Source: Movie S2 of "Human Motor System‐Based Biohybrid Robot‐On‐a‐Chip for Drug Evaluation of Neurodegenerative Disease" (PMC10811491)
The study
The authors join a cerebral organoid (from human iPSCs), motor neuron spheroids (from human neural stem cells, mixed with HUVECs and magnetic nanorods) and a skeletal muscle bundle on a 3D-printed polymer substrate, and test chemicals on this device by tracking the muscle bundle under a microscope.

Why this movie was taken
It films the muscle bundle of the cerebral organoid-based device before (control) and after treatment with 100 µM glutamate, a neurotransmitter. The image is plain light microscopy with no fluorescent marker, one view at a time. The first frame carries the printed label "Before Glutamate treatment"; the last frame has no label and is presumably from the treated part, but this is not certain. The text mentions 30 min for the treatment or recording; the wording is unclear. No clock or scale bar is visible in the first and last frames, and playback speed is not stated. No label says which part of the picture is the bundle. The species of the muscle cells is not stated in the available text.

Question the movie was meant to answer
Does the movement of the muscle bundle differ before and after glutamate, and if so, how?

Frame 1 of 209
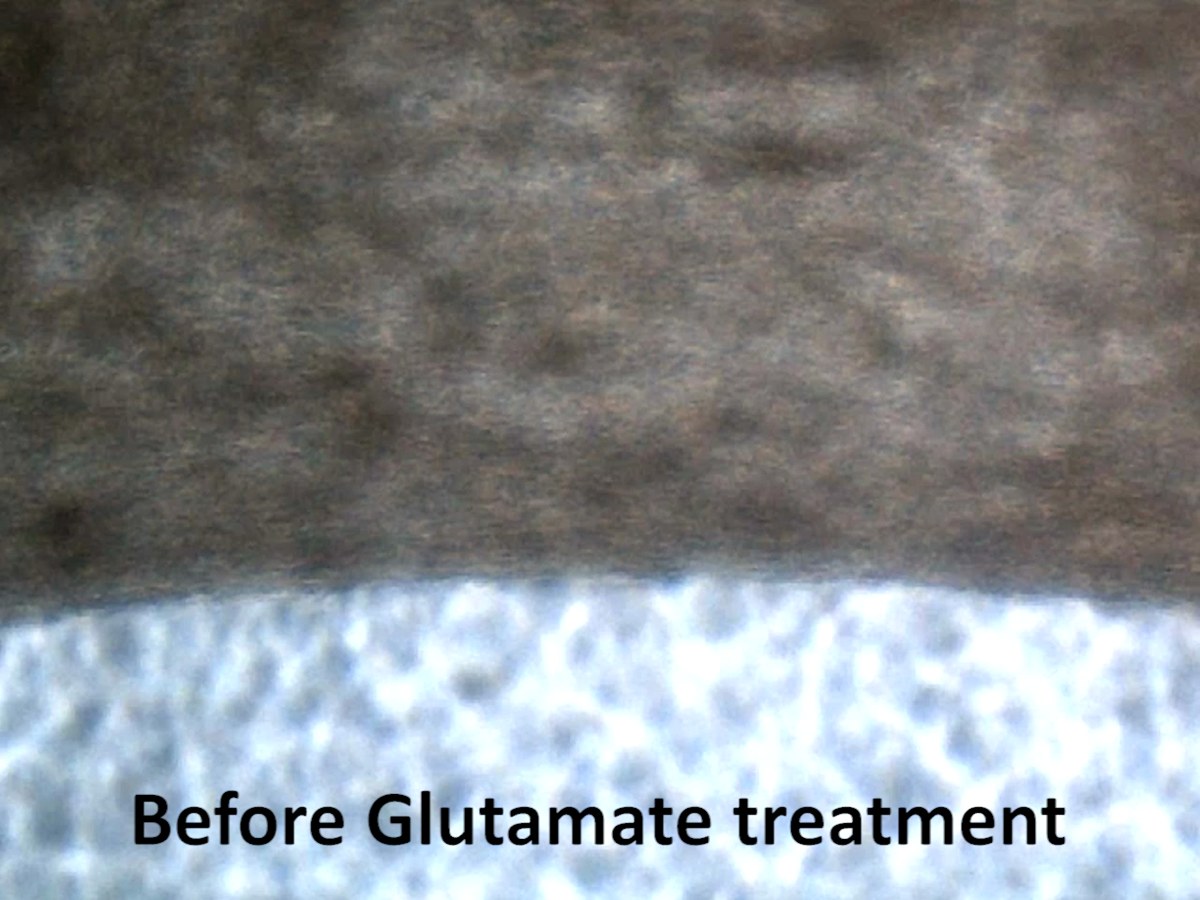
The dense, light-blocking tissue is most likely the skeletal muscle bundle, the output end of a small motor pathway whose cerebral organoid and motor neuron spheroids are not identifiable in this view. Its smooth, gently curved border and faint streaks running roughly along it fit myotubes packed lengthwise under tension, though single fibres and striations cannot be resolved through such thick tissue. The mottled bright area beyond the border is probably the culture surface or out-of-focus material; I can't identify it as cells.

In such a circuit, cortical-type neurons would excite motor neurons through glutamate, and motor neurons would release acetylcholine onto the myotubes. Depolarisation then releases calcium from the sarcoplasmic reticulum, and actin and myosin shorten the fibres. Vertebrate neuromuscular junctions rely on acetylcholine, so 100 µM glutamate should act mainly upstream, opening AMPA and NMDA receptors on neurons. More twitching afterwards would suggest neural drive reaching muscle; sustained exposure could instead silence neurons through depolarisation block or excitotoxicity. Myotubes can also twitch spontaneously, so movement alone does not prove innervation.

The label places the bundle in its untreated state. It looks intact and continuous, but one frame cannot show whether it is resting or contracting.

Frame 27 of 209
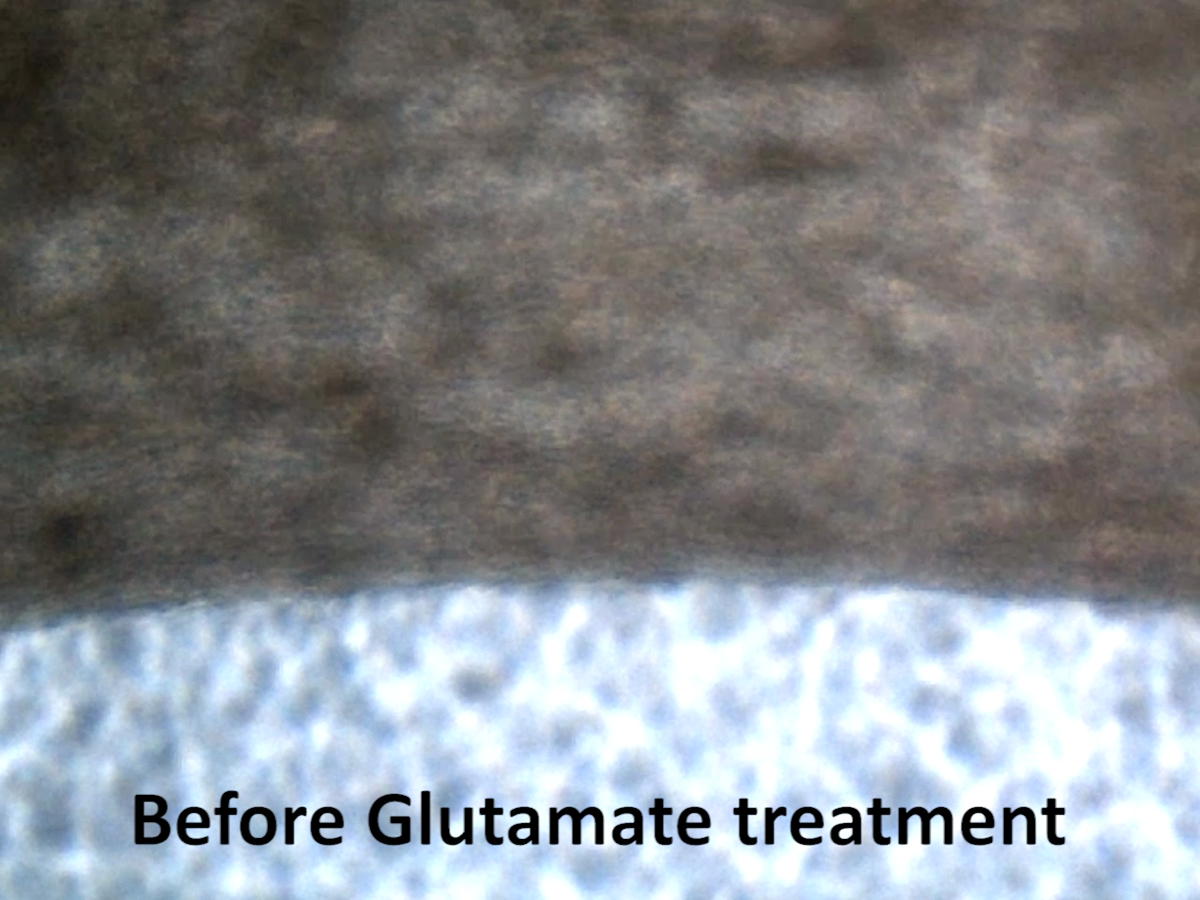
The untreated bundle is already in constant small motion, and the movement belongs to the tissue: its border and internal dark patches shift in and out together in nearly every new image, while the background speckles hold their places. That argues against stage drift. The border starts at its innermost point, reaches its outermost a few frames before the end of the interval, and reverses many times between, over a range a little under 1% of the view's width. The patches also slide slightly along the fibres, in either direction.

Weak baseline twitching could explain this, with some myotubes shortening and relaxing and their neighbours being carried along through shared matrix. The patches keep their arrangement, so the bundle shifts as a unit, without an obvious local contraction. Passive rocking or vibration remains possible. If it is twitching, spontaneous myotube activity and motor neuron input would look alike; in other neuron-muscle co-cultures, many strips contract before any stimulus (PMC7064368). This restless state, not a still muscle, is the baseline for judging glutamate.

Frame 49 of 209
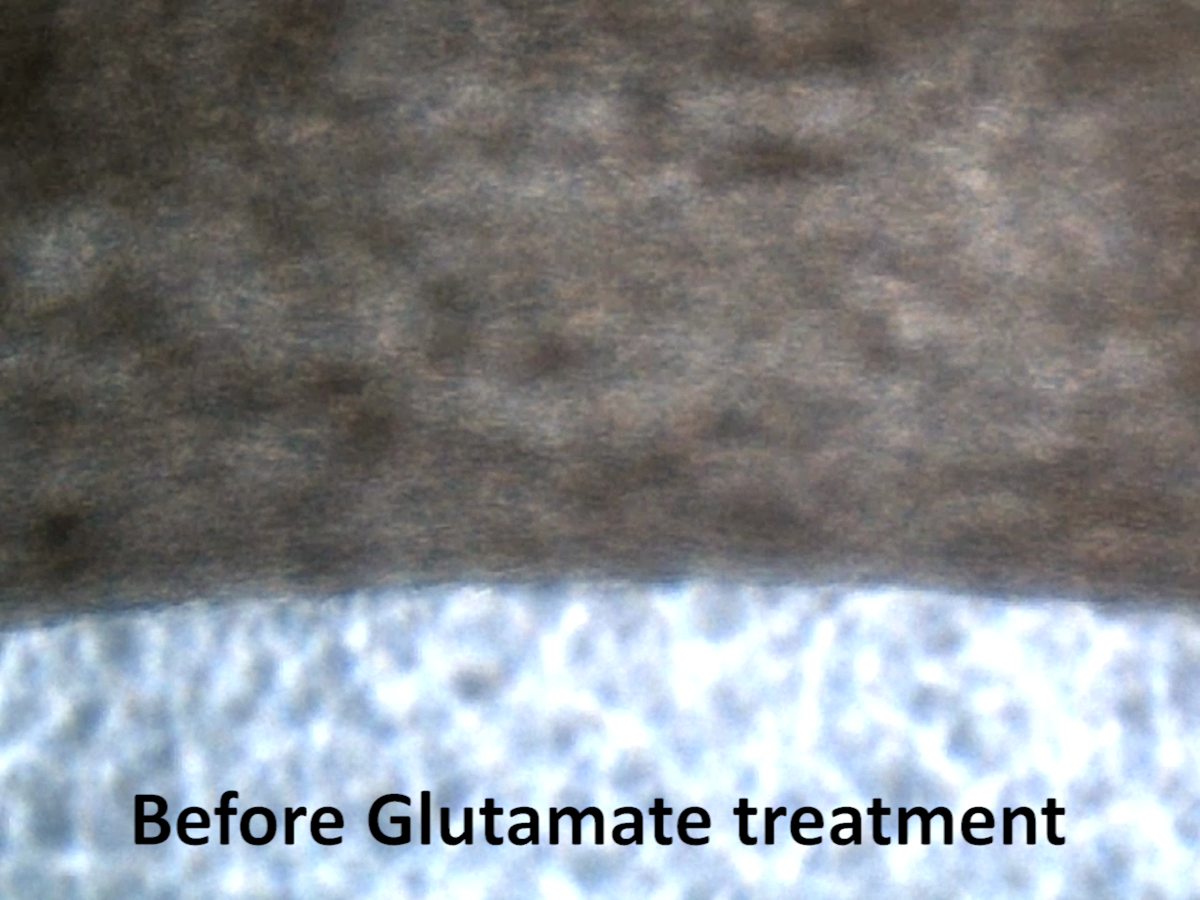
The untreated bundle keeps up its small back-and-forth movement, so it is not at rest. Its border and internal dark patches shift in and out together over the fixed background speckles, reversing in most new images, and at frame 46 the border draws in and then returns by 49. The range is somewhat narrower than before, about 0.7% of the view's width. Small slides along the fibre direction come with it, in both directions and without a lasting displacement.

Weak shortening and relaxing of myotubes elsewhere in the bundle could pull this stretch to and fro, since the patches keep their spacing and nothing here visibly bunches up. Slow settling would not reverse so often, but vibration or rocking would. The lack of a strong stroke suggests that few myotubes are firing together, or that their force is absorbed by the matrix and attachments; it does not show that the motor neurons are silent. The repeated reversals support my suggestion of weak baseline activity, without showing its source.

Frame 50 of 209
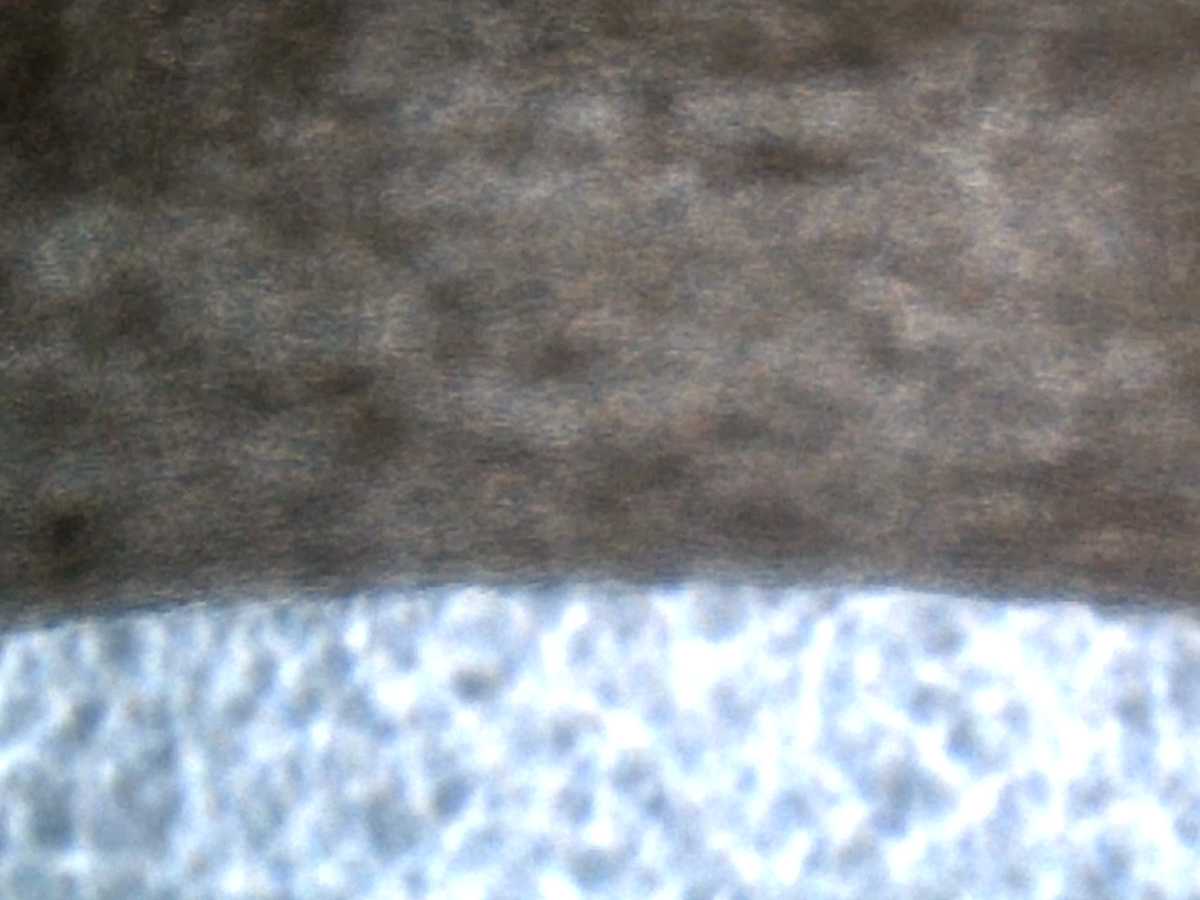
The bundle makes one of its small shifts across this single-frame step, mainly along the fibres. Its internal dark patches slide lengthwise together by about 0.4% of the view's width, by nearly the same amount from one end of the view to the other, while the border moves only slightly outward and keeps its curve. The background speckles do not move, so this is tissue movement. It is no larger than the earlier shifts, and the patches keep their spacing, so this stretch is again being carried without visible local shortening.

The "before" label vanishes here, but the background pattern matches exactly and the tissue texture continues, so this is almost certainly the same untreated recording without its caption. Nothing in the muscle suggests that glutamate has just acted. Even if it had been added, it would still have to reach and excite the neurons before their drive changed the myotubes' contraction. I therefore still treat this as the low-activity control, and the missing label alone cannot identify later frames as treated.

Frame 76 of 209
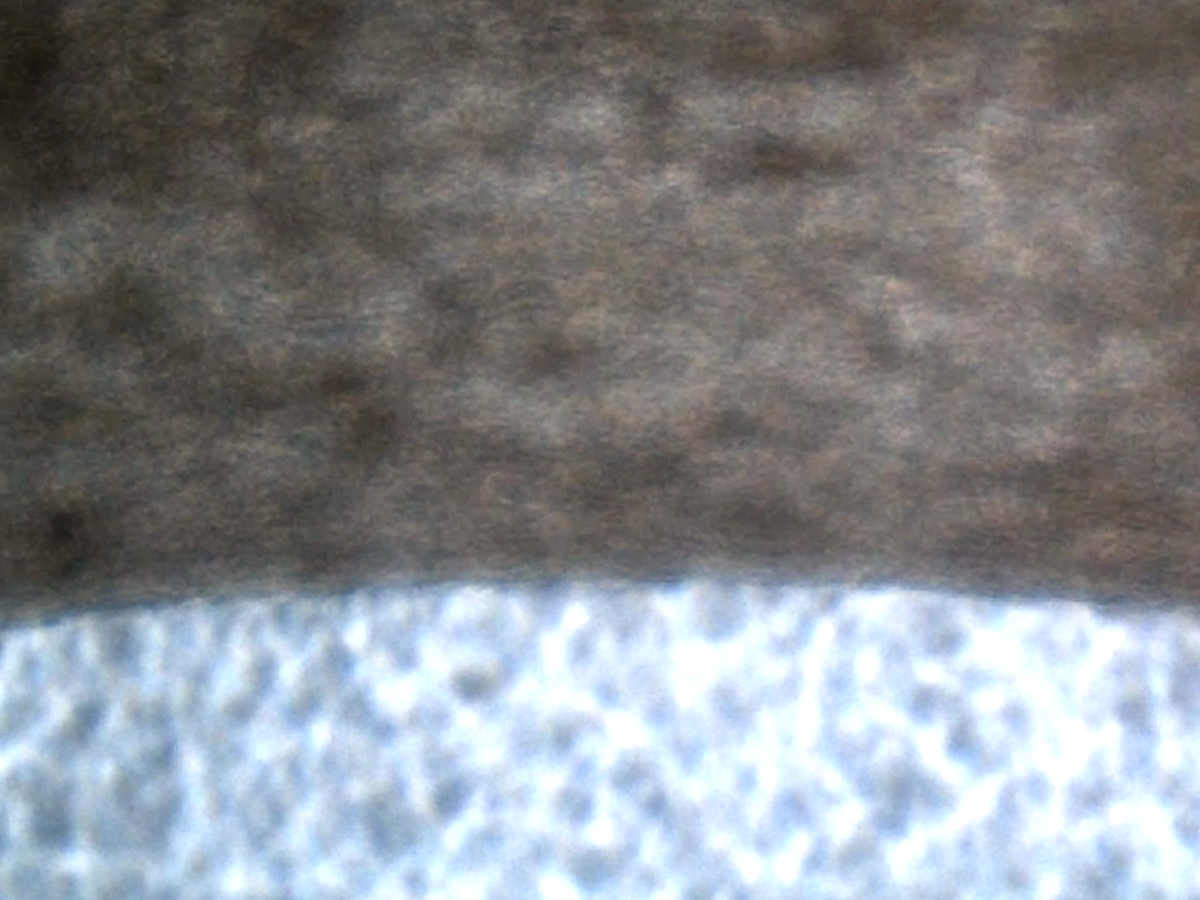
The bundle keeps moving back and forth and now makes its clearest quick strokes so far. Around frames 61 to 64 its border goes from well out to well in and back out again in successive new images, each stroke covering about 1% of the view's width. The dark patches inside move with it by nearly equal amounts, and the background speckles stay put. A second inward dip and outward rebound follow near 73 to 75, and the border ends close to where it began.

These resemble the smaller in-and-out shifts of the labelled control. Some myotubes could be shortening and relaxing, probably outside this view, and tugging this stretch through shared matrix, because the patches keep their spacing and nothing here visibly bunches up. The abruptness makes slow settling a poor explanation, but vibration of a suspended bundle would look much the same. Spontaneous myotube firing and motor neuron drive also remain indistinguishable.

The caption is absent. The strokes are somewhat larger than before but still small, and they do not establish which condition this is.

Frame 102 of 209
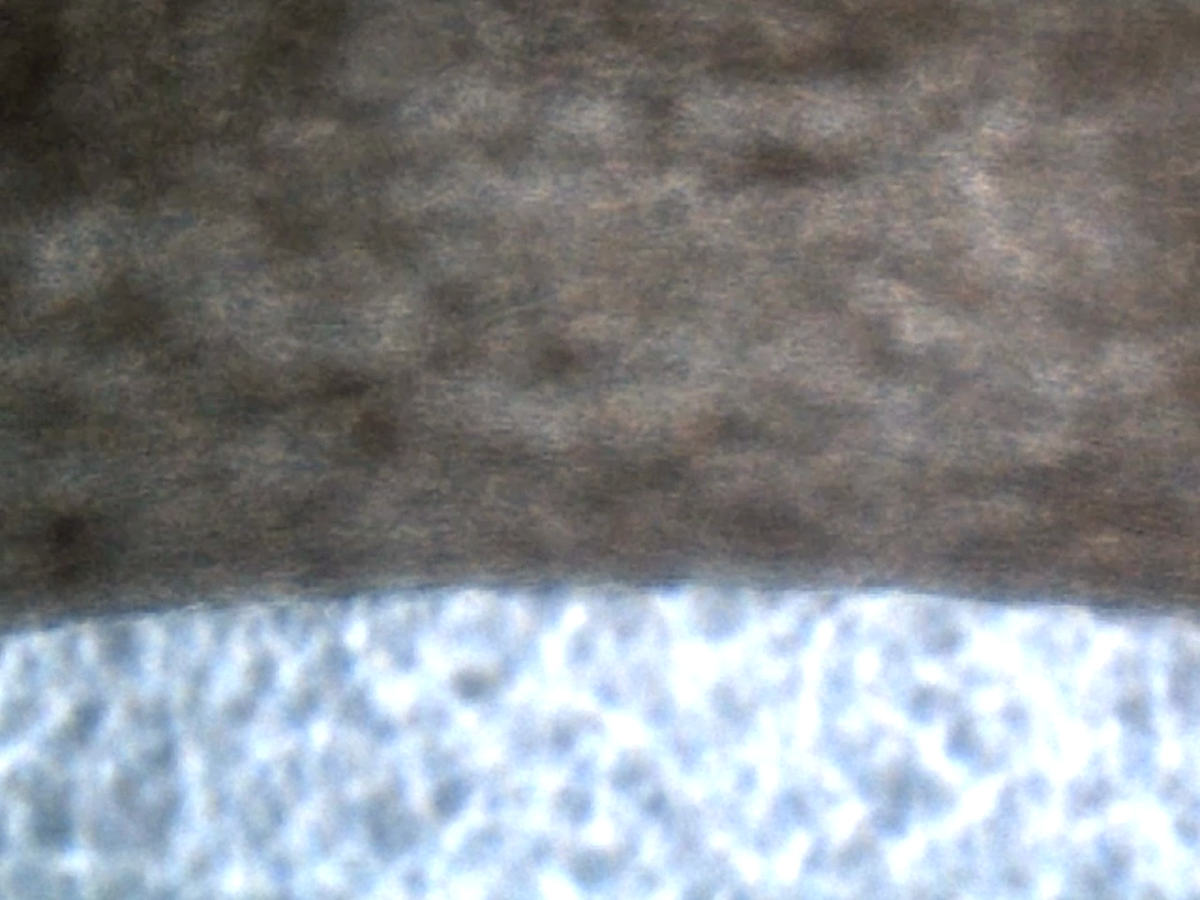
The bundle continues its repeated small strokes, with no sustained contraction. Its border and internal dark patches reverse in most new images, drawing to their innermost point at frame 84 and jumping outward at 86 by about 1% of the view's width, then making several smaller in-and-out movements up to 102, where they end outward. The background speckles hold their places, so the tissue itself is moving.

The patches travel together with their spacing kept, apart from small slides along the fibres, so this stretch is probably being carried rather than visibly shortening. Weak shortening of myotubes outside the view could tug it through shared matrix and attachments, with elastic recoil returning it. Inward and outward movements look equally abrupt, so their speed does not show which is contraction. Vibration or rocking in the medium could produce the same motion.

The strokes are about as large as those around frames 61 to 64 and remain small, with no strong synchronous twitch. Nothing here shows glutamate-driven neural output reaching the muscle, and the condition is still uncertain.

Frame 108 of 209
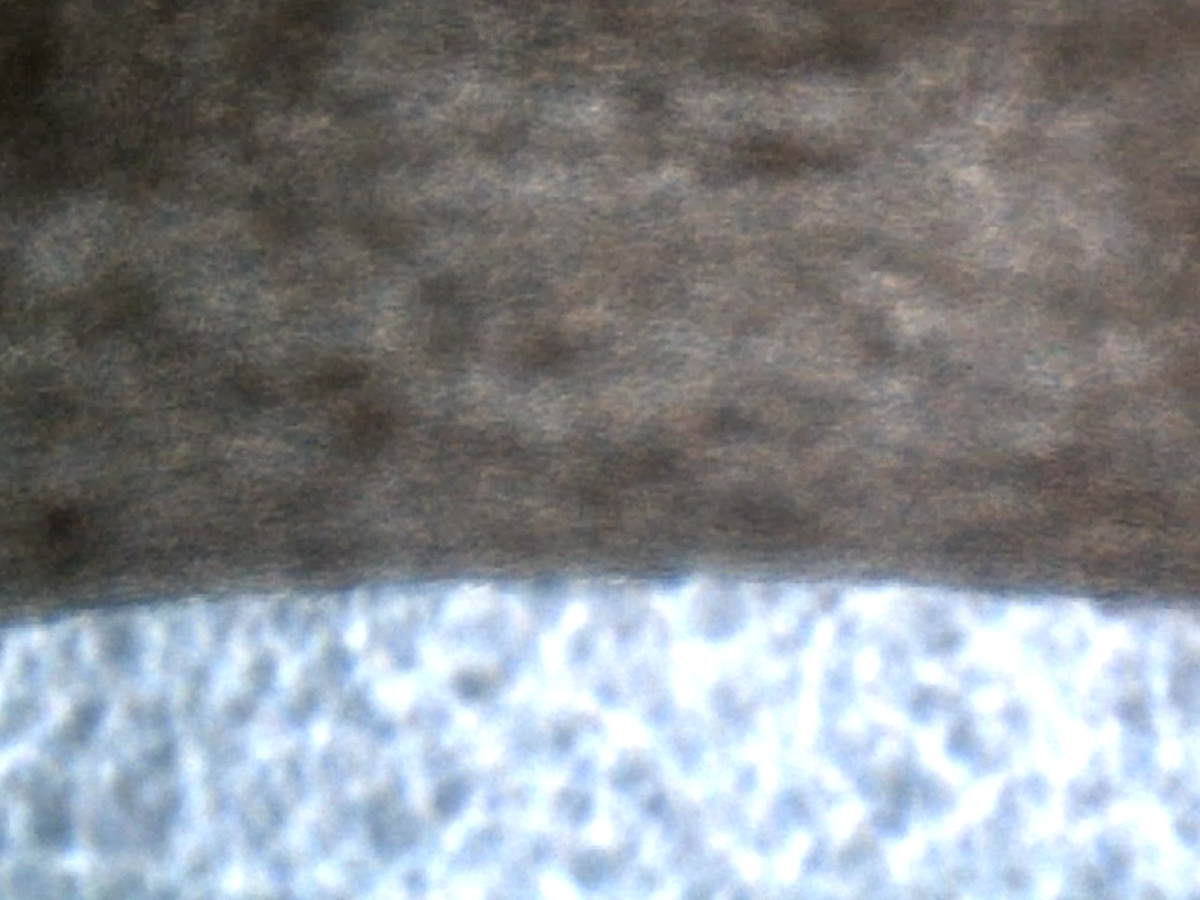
The bundle goes on moving back and forth as before, probably through repeated weak twitches. Its border and internal dark patches draw inward together, swing back out close to where they began, then draw inward again, all within six frames, while the background speckles hold still. Strokes this abrupt, and rather larger, have already occurred, for example around frames 61 to 64, so this is not a new, quicker rhythm.

The patches also shift slightly along the fibres, by much the same amount near the border and deeper inside and at both ends of the view. That fits this stretch being pulled lengthwise as a unit by myotubes shortening elsewhere, with calcium re-uptake and elastic recoil returning it. The repetition makes slow settling a poor explanation, although vibration of a loosely held bundle could still produce it.

Motor neuron drive and spontaneous firing of the myotubes would look alike. The surroundings match the control and no treatment label appears, so I can't attribute these movements to glutamate.

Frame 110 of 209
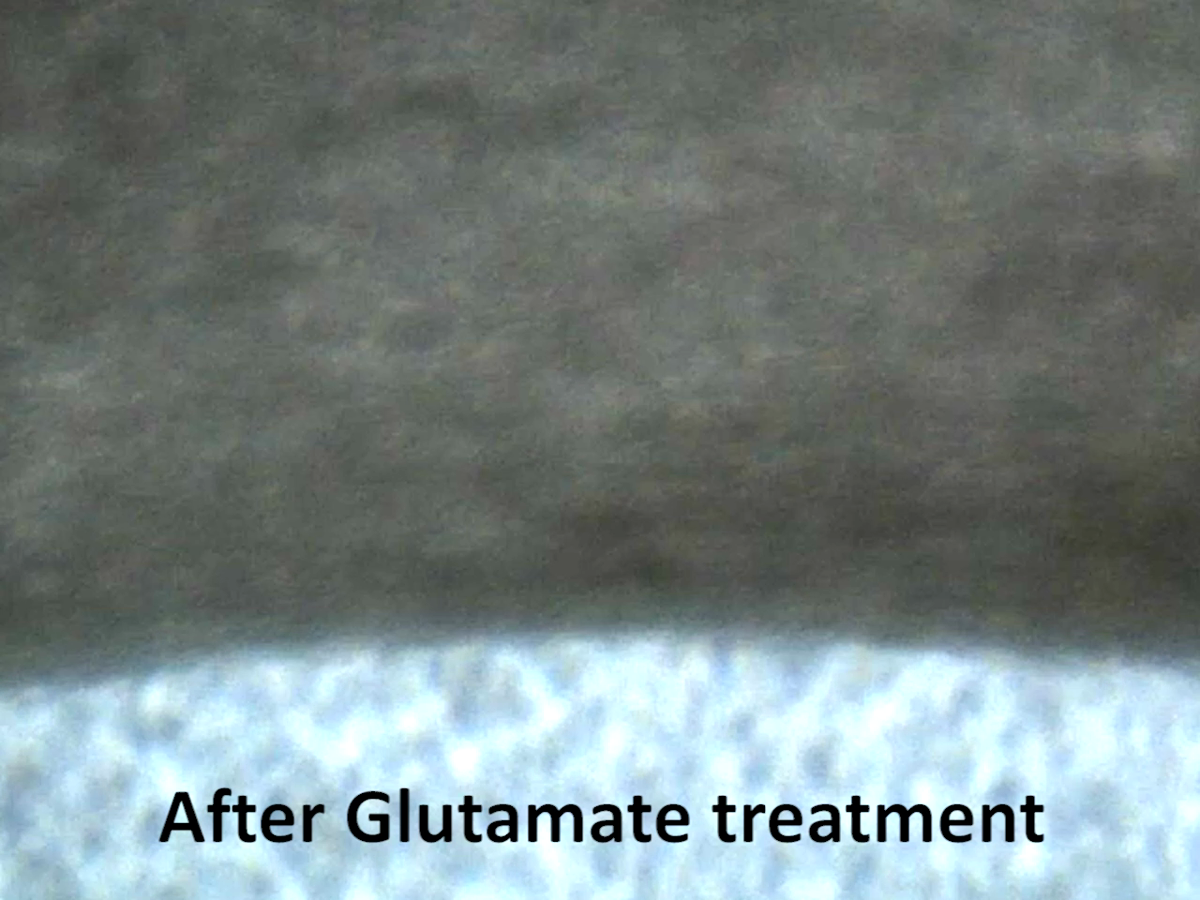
The bundle is now in its glutamate-treated state, according to the new label, but this frame cannot yet show how its contraction has changed. The background pattern, focus and lighting all differ, so this is a separate recording, and the border's new position cannot be read as shortening or relaxation. The tissue remains continuous, with a similar gently bowed edge and lengthwise streaks, so this stretch has not visibly torn or collapsed. That says nothing about whether the neurons upstream are healthy.

The time since glutamate was added is not shown. Early on, neurons could be firing more and driving the myotubes through acetylcholine; later, receptor desensitisation, depolarisation block or calcium overload could have quietened them.

The label also helps settle my earlier doubt: the uncaptioned frames up to 108 were almost certainly still control. The quick back-and-forth movements there are therefore probably baseline activity, and treated movement must be judged against them, not against a still muscle.

